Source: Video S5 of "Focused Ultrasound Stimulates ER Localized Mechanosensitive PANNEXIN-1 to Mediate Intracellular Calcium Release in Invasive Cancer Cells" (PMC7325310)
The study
The authors apply focused ultrasound, without contact, to cultured human cancer cells and use drugs, knockdown and transfection to ask which channels take part in any calcium signalling.

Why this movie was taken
It is one of three movies (S3–S5) of PC-3 cells, an invasive human prostate cancer line, given a scrambled control peptide, a PANX1-blocking peptide or Xestospongin C, an IP3 receptor inhibitor. Going by the file number, this is the Xestospongin C dish (2 µM, about 20 min before imaging); nothing in the frames confirms it. Cells are loaded with Fluo-4 AM (shown in grey, brighter when intracellular calcium rises). Single field, epifluorescence, 4× objective, 1 frame per second, about 240 s. A 46-MHz transducer delivers ultrasound from 50 to 200 s; its beam is about 70 µm wide at the focus, whose position is not marked. No scale bar or clock is visible in the frames supplied.

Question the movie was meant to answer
With IP3 receptors inhibited, does the fluorescence of the cells change during ultrasound, and if so when, where and in what pattern?

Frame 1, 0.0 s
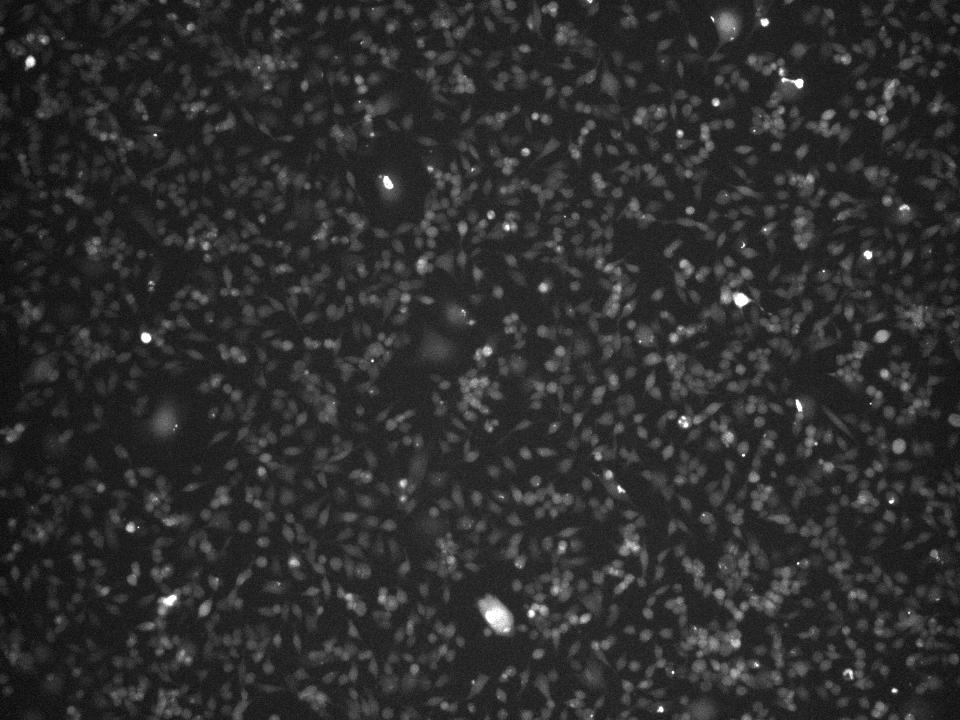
The PC-3 cells are at rest, 50 s before ultrasound, holding cytosolic calcium low by pumping it out across the plasma membrane and into the endoplasmic reticulum. Most give only a dim, fairly even Fluo-4 signal, and no cluster or patch of neighbours stands out as a responding group, although one frame cannot exclude spontaneous flickers. They form a dense but gapped layer of spindle-shaped and rounded cells, many touching, so a signal could pass by contact or by diffusion through the medium.

In other cells, mechanical stimulation can open calcium-permeable channels or release ATP, for instance through PANX1. ATP acting on P2Y receptors generates IP3, and IP3 receptors then empty the ER store, which can carry a wave far beyond the stimulated cells. The beam covers only a few cells, so a wide response would imply relay between cells. If this is the Xestospongin C dish, that release step is meant to be impaired, but the drug is not a reliable blocker: in permeabilized DT40 cells even 20 µM hardly reduced IP3-evoked release (PMC4080982). Any remaining rise could therefore be calcium entry, another store pathway or incomplete block.

The few very bright cells and compact bodies are probably dying or calcium-overloaded cells, or dye-rich clumps. Because single-wavelength Fluo-4 brightness also depends on loading and cell thickness, each cell's change from its own baseline is the useful measure.

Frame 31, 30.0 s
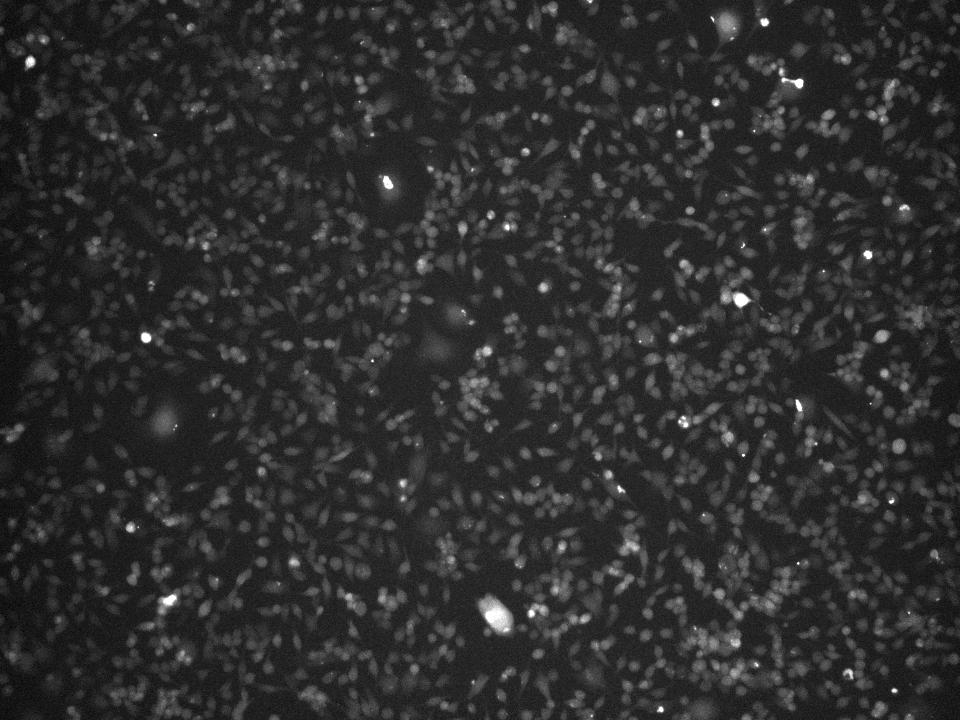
The PC-3 cells stay at rest through these 30 s of pre-stimulus baseline, with calcium entry and leak apparently balanced by pumping. Nearly all keep the same dim Fluo-4 signal, and no group of neighbours brightens together or in sequence. At most, an isolated spindle-shaped cell or thin process looks slightly brighter, perhaps a small spontaneous rise, but its neighbours do not follow. Any faint overall dimming is as easily explained by dye bleaching as by falling calcium.

The dish therefore shows no obvious spontaneous wave at this magnification, so a coordinated rise after 50 s would stand out from this background. The quiet says nothing yet about IP3 receptor block, because unstimulated cells may make little IP3 anyway. The very bright cells and bodies also remain steady, which fits lasting calcium overload or trapped dye better than brief signalling.

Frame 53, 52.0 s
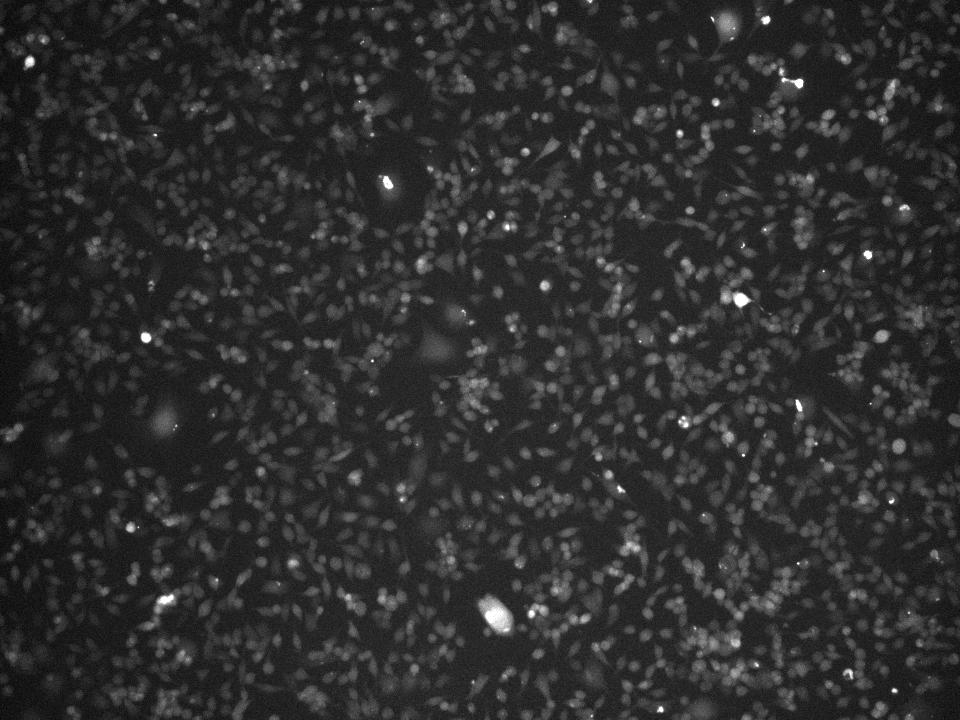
The PC-3 cells receive the first push of the ultrasound but show no coordinated calcium response yet: most keep their baseline Fluo-4 signal, and no group brightens together or as a front. One broad spindle-shaped cell is brighter than at the start, but its slow rise began at about 30 s, well before the stimulus, so it is spontaneous.

The clear change is mechanical. Between 48 and 49 s, about the start of ultrasound, some forty loosely attached rounded cells and bright bodies across the whole field jump at once, most by one or two tenths of a cell width and a few by a whole one. Nearly all move outward from one point, beside the central cluster. There, a small group of cells rearranges and loses a bright rounded cell that had held steady until 48 s. Firmly spread cells stay put. Acoustic force or streaming spreading from the focus probably does this, and the outward pattern puts the unmarked focus at or near that small group.

Two seconds is too short to judge the block. In other PC-3 dishes under focused ultrasound, calcium waves began 5 to 25 s after onset (PMC5545605).

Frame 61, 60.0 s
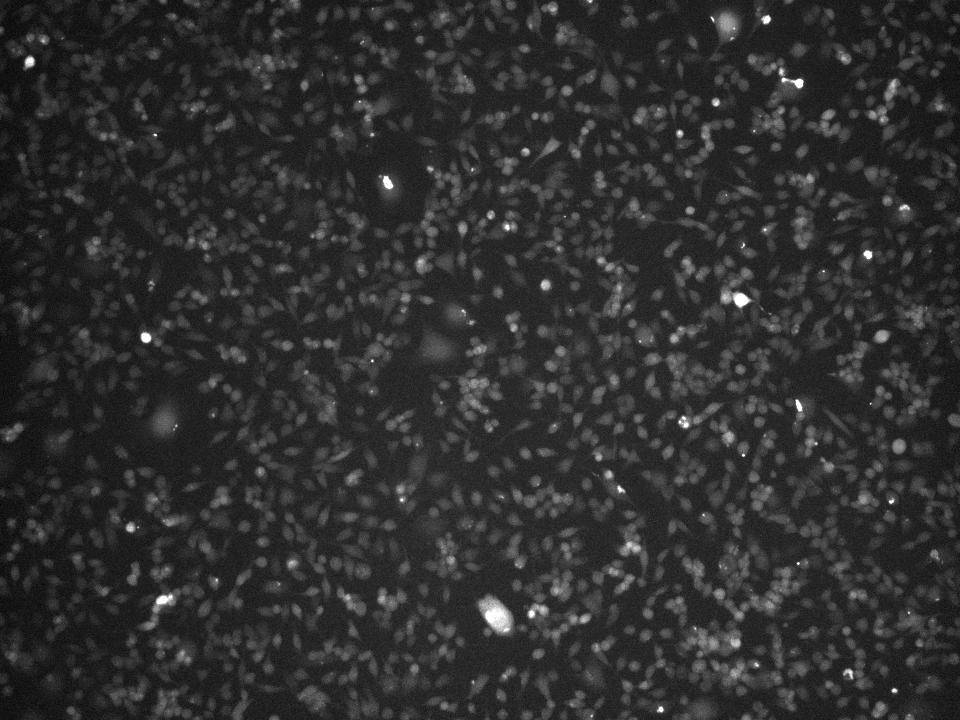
The PC-3 cells remain close to resting calcium after about 10 s of ultrasound. Their Fluo-4 signal stays near baseline across the field, and no group of neighbours shows a rise that spreads outward; at most, a few isolated cells drift up slowly. The small group that lost its bright rounded cell also stays quiet, and that cell's place remains empty. The force that shifted loosely attached cells was therefore not enough to raise calcium strongly in the cells left at the centre of the push, at least so far.

Calcium entry and any store release are probably still being matched by pumping. That fits blocked IP3 receptors, but equally a delayed response: waves in other PC-3 dishes began 5 to 25 s after onset (PMC5545605), and ATP needs time to accumulate and drive enough IP3 production. A weak stimulus, or small rises lost at 4×, would look the same. With 140 s of ultrasound left, this silence cannot yet be credited to the inhibitor.

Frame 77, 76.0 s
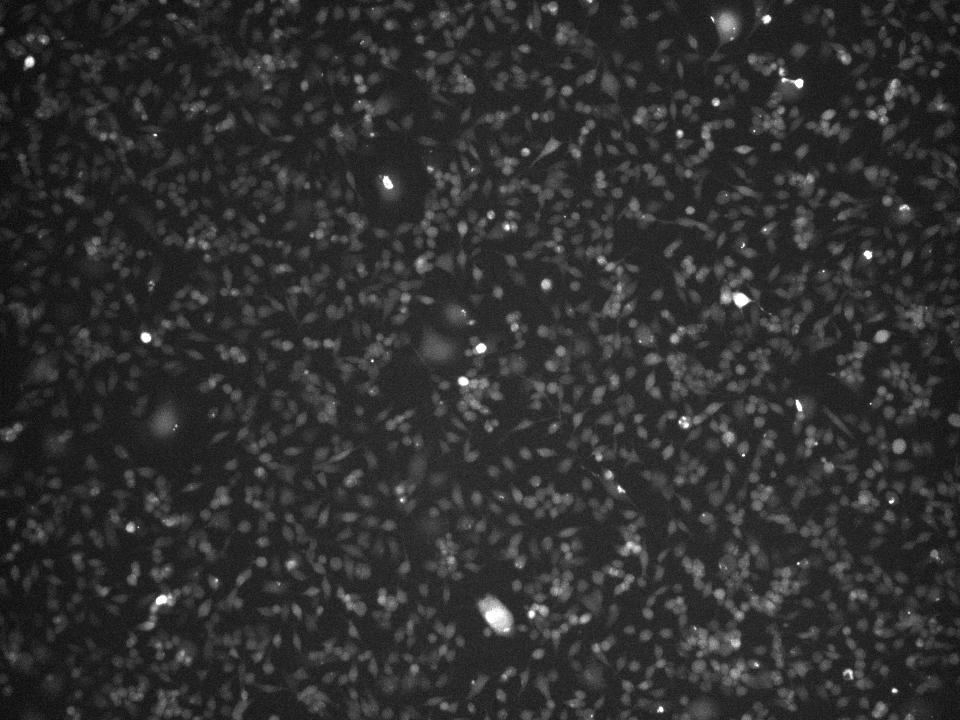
Two PC-3 cells near the middle of the field now raise their calcium strongly, one after the other, the first clear rises since ultrasound began. The first cell belongs to the small group that lost its bright rounded cell. Its Fluo-4 signal creeps up from about 62 s, jumps between 67 and 70 s and stays high through 76 s. The second, about four cell widths away at the near edge of the central cluster, is still dim at 73 s and bright by 76 s. The cells around and between them stay near baseline, so nothing spreads as a front. A few isolated cells much farther away gain calcium only weakly and slowly.

The first strong responses thus come at the centre of the outward push seen at onset, two independent signs that the focus lies here. The sustained rises probably reflect calcium entry through mechanically opened channels or a damaged membrane, with release through unblocked store channels also possible. A bright cell drifting in could mimic a rise, but both cells brighten in place. Missing relay fits IP3 receptor block without proving it.

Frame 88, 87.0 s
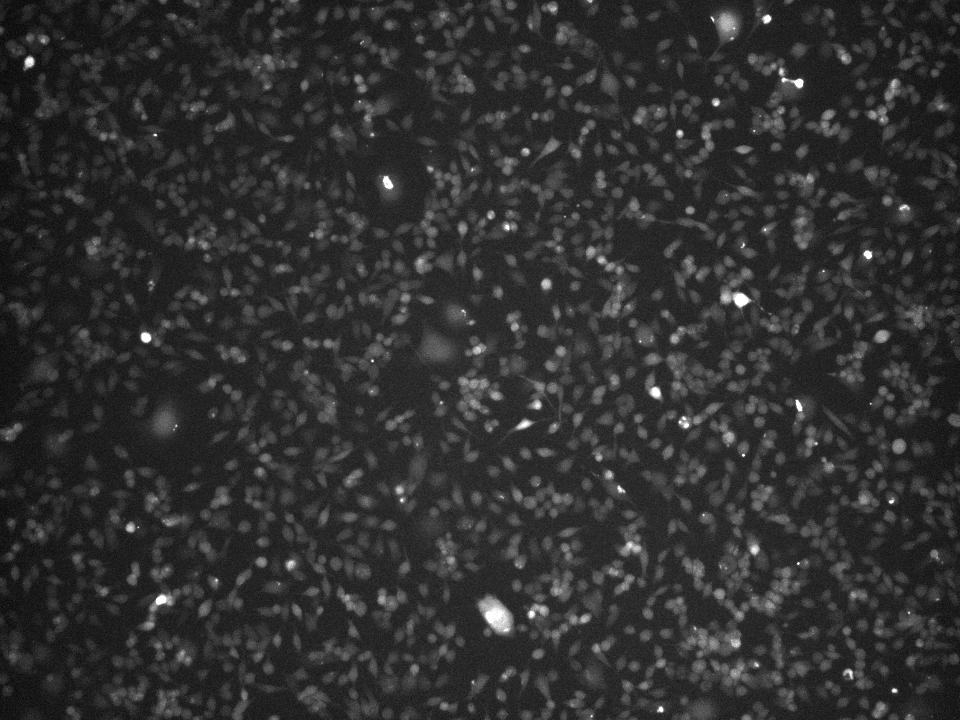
The first two PC-3 cells now bring their calcium back down while other cells, farther out, begin to fire. The first responder's Fluo-4 signal fades from about 79 s and the second's from about 82 s; both have lost about four-fifths of their rise by 87 s, after roughly 10 to 15 s. Recovery in place suggests that pumps cleared the calcium, making the membrane damage I suggested earlier, and a drifting bright cell, less likely.

A cell many diameters away starts to rise at about 83 s. A spindle-shaped cell and a small cell beside it, nearer the first pair, are bright only by 87 s, when a more distant cell also brightens. Most cells between them stay dim, so timing among these few does not follow distance as in a simple contact-borne wave.

These cells probably lie outside the narrow beam, so a diffusible signal such as ATP may be reaching a sensitive few. In other PC-3 dishes, ultrasound responses crossed a cell-free gap and persisted without time for gap junctions to form, which points to an extracellular messenger (PMC5545605). Streaming or spontaneous firing remains possible here. Calcium entry or incomplete IP3 receptor block could supply the rises.

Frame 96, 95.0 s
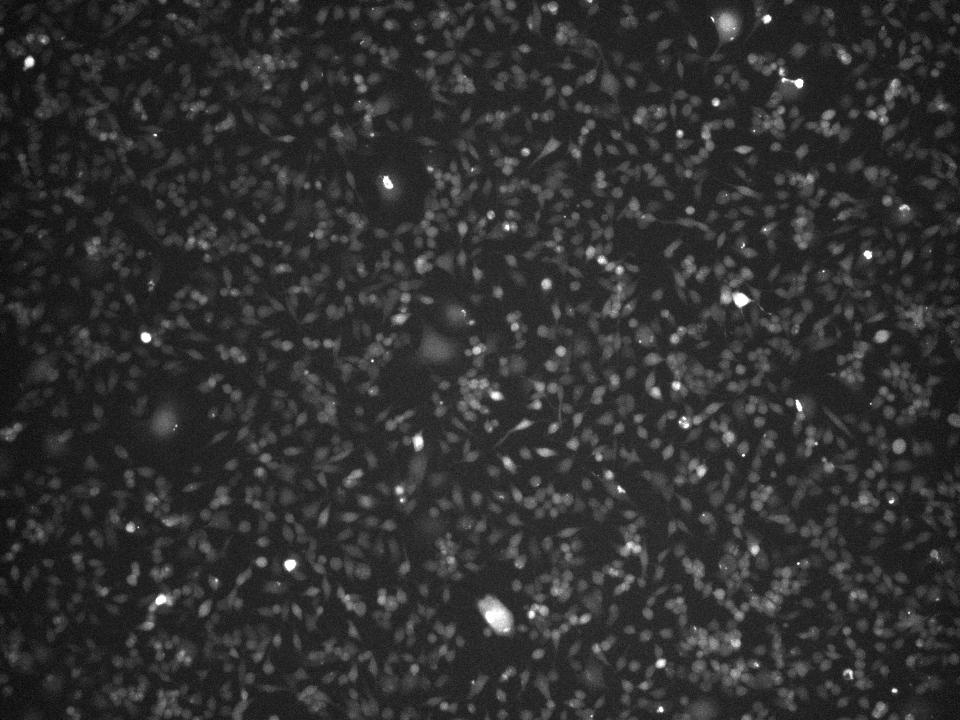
The PC-3 cells are now passing through staggered, transient calcium rises, with new cells firing as the earlier ones recover. The spindle-shaped cell and its small neighbour, bright at 87 s, have lost about half of their rise by 95 s. Between 88 and 92 s, a cell at the nearby cluster's edge and others a few diameters away brighten, as does a much more distant rounded cell. A further cell across a gap switches on abruptly between 92 and 94 s.

Farther out, one cell fades from its 87 s peak while an adjacent cell rises at about 92–95 s, which could be local relay or coincidence. About 3 to 4% of the cells are now clearly raised, up from 2% at 87 s, and they are densest around the probable focus. Most cells stay dim and no continuous front forms, so a diffusible signal such as ATP, reaching cells of differing sensitivity, is the likelier explanation. The growing number of responders makes purely spontaneous firing less likely. If this is the Xestospongin C dish, signalling is not abolished: block may be partial, or calcium entry, perhaps through P2X channels, may drive the rises.

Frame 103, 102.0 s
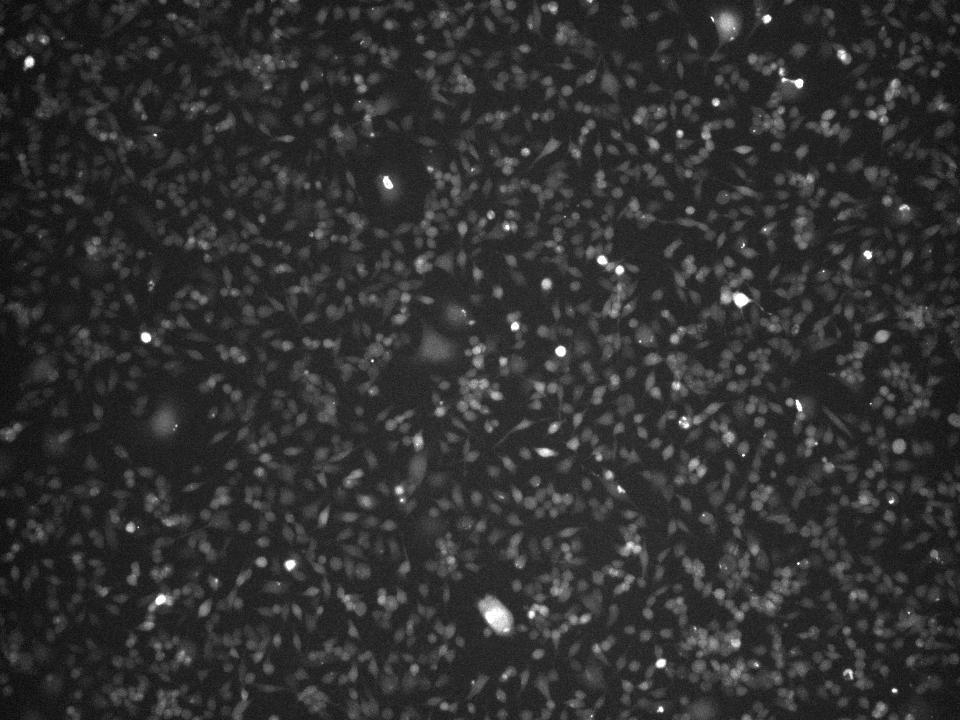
The PC-3 cells continue their brief, staggered calcium rises, with a new set firing while the last recovers. The cluster-edge cell and the cell across the gap fade through 102 s, so their transients last roughly 10 to 15 s, similar to the first pair, and pumping still clears the calcium.

On the other side of the cluster, two adjacent rounded cells farther out brighten over about 94–100 s, while two separate rounded cells nearer the cluster rise over about 97–102 s. A spindle-shaped cell also strengthens, and a much more distant cell brightens by 102 s. The farther pair is not later than the nearer cells, and most cells between stay dim, so sensitivity seems to matter as well as distance.

The adjacent pair could be coupled or share a local signal such as ATP. Rounded cells may respond more readily, though their thickness also exaggerates Fluo-4 brightness. The response is thin for this cell line: about 4 to 5% of cells are raised at 102 s, against about 43% at the same moment in the study's scrambled-peptide PC-3 dish. That fits weakened store release if this is the Xestospongin C dish, but each condition is seen in one dish here.

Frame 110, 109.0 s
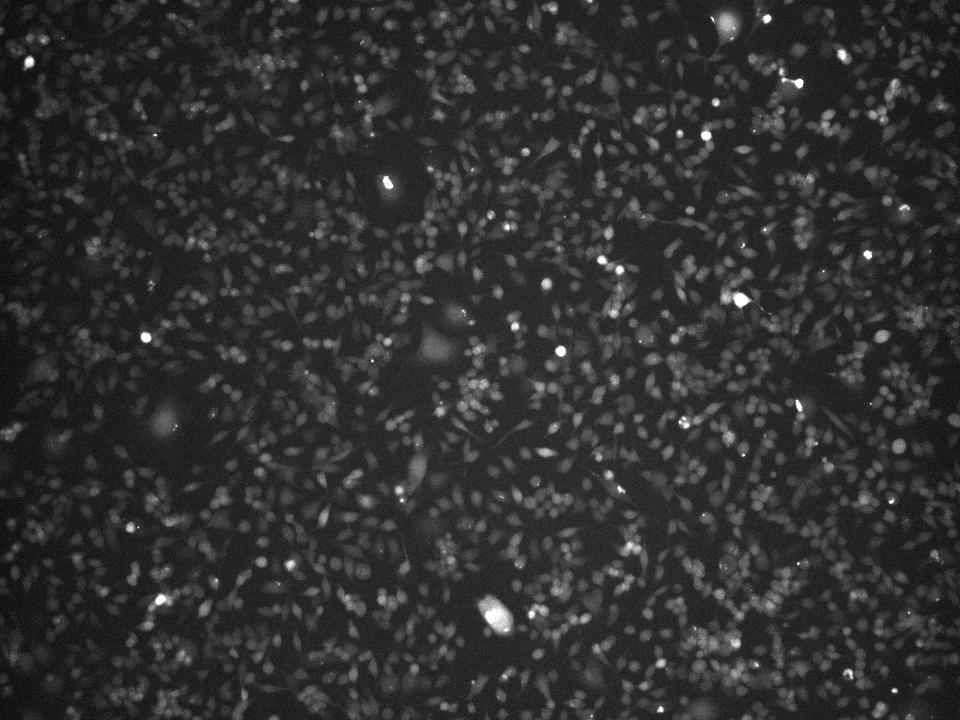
The PC-3 cells are still being recruited faster than they recover: the share with clearly raised calcium grows from about 4.5% at 102 s to more than 6% by 109 s, although several bright cells are fading. Of the two rounded cells near the cluster that were bright at 102 s, one dims clearly by 109 s while the other stays intense, so transient length varies between cells. The spindle-shaped cell and some distant responders also fade, and the adjacent pair only begins to weaken.

The new responders lie farther out. A rounded cell well beyond that pair starts up between about 104 and 106 s and is strong by 107 s, and many cells show smaller rises. The median responder now fires about 19 cell widths from the probable focus, against about 11 at 80–90 s. Beside the pair, one or two touching cells seem to brighten modestly, near the limit of 4× detection.

Most cells between responders remain quiet, so sparse recruitment by a diffusible signal still fits best, with its reach slowly widening. Some distant cells fired early and spontaneous firing could explain any single one, so this is a statistical drift rather than a front.

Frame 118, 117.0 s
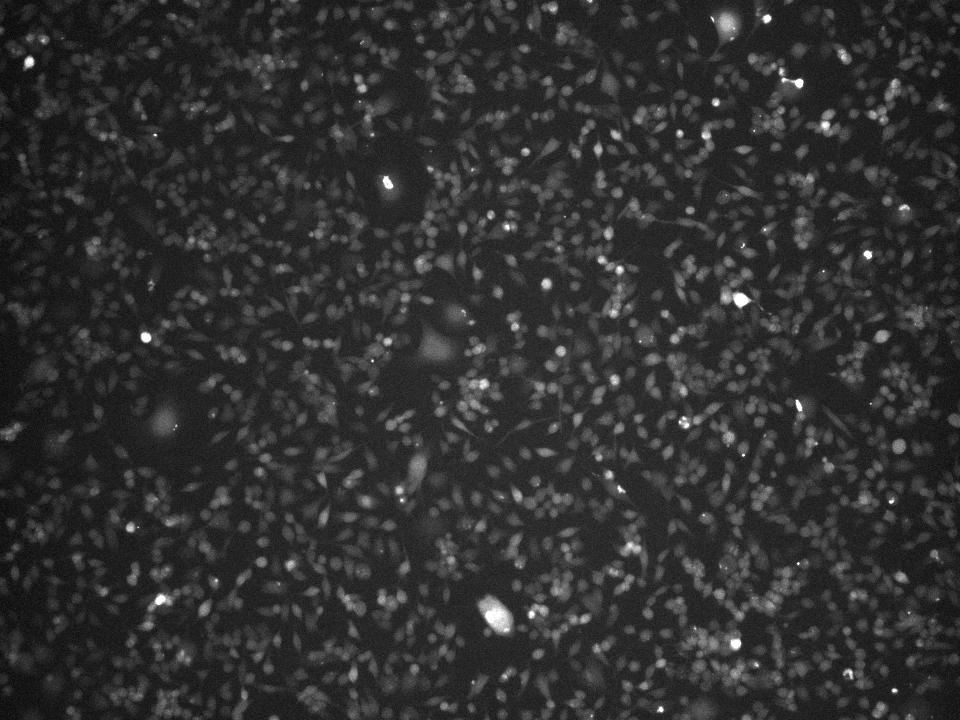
The PC-3 cells now fire at their highest rate of the recording so far, while earlier responders pump calcium back down. The rounded cell still intense at 109 s fades steadily to a modest signal by 117 s, so its transient lasted about 20 s. The adjacent pair separates: one cell has mostly recovered, the other keeps about three-quarters of its rise. The late-firing cell beyond them dims.

Near that late responder, a spindle-shaped cell brightens over about 112–114 s and a small rounded cell follows by 114–116 s. A cell in the central cluster and another several diameters away also rise over about 113–117 s, as do distant cells, one strongly by 116–117 s.

The median responder now lies about 25 cell widths from the probable focus, so recruitment has drifted outward at roughly half a cell width per second. In uninhibited PC-3 cells the wave travels at 50–100 µm/s, several cell widths per second (PMC5545605). Renewed firing near the centre shows this is not a single outward wave. Ultrasound is still on, so repeated ATP release is possible, as are delayed responses or spontaneous firing. Full recovery in many responders favours regulated signalling over membrane damage, but does not separate calcium entry from residual store release.

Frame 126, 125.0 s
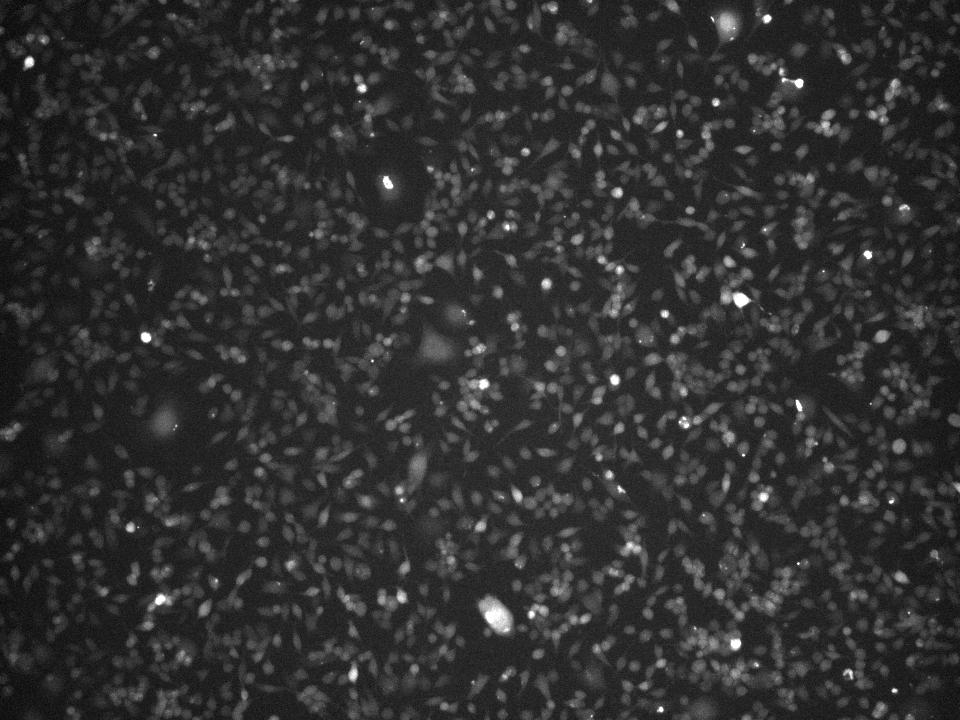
The PC-3 cells enter a fresh bout of calcium rises about 70 s into ultrasound, again as scattered single cells. The central-cluster cell that was already rising at 117 s climbs further and stays bright. A rounded cell several diameters away, modest at 117 s, intensifies by about 121 s. Over nearly the same 120–121 s, two more rounded cells farther out switch on, as does a distant elongated cell on the other side of the field. Another distant cell is bright only by 125 s. Meanwhile several earlier responders fade.

Near-simultaneous onsets in widely separated cells, with quiet cells between, are hard to explain by contact relay or one advancing front. ATP that has already spread may be bringing sensitive cells to threshold independently, with spontaneous firing adding some. Each responder must have a source of calcium, by entry or residual store release. If Xestospongin C is present, it has not silenced the dish, but these frames cannot show how much it has reduced the response.

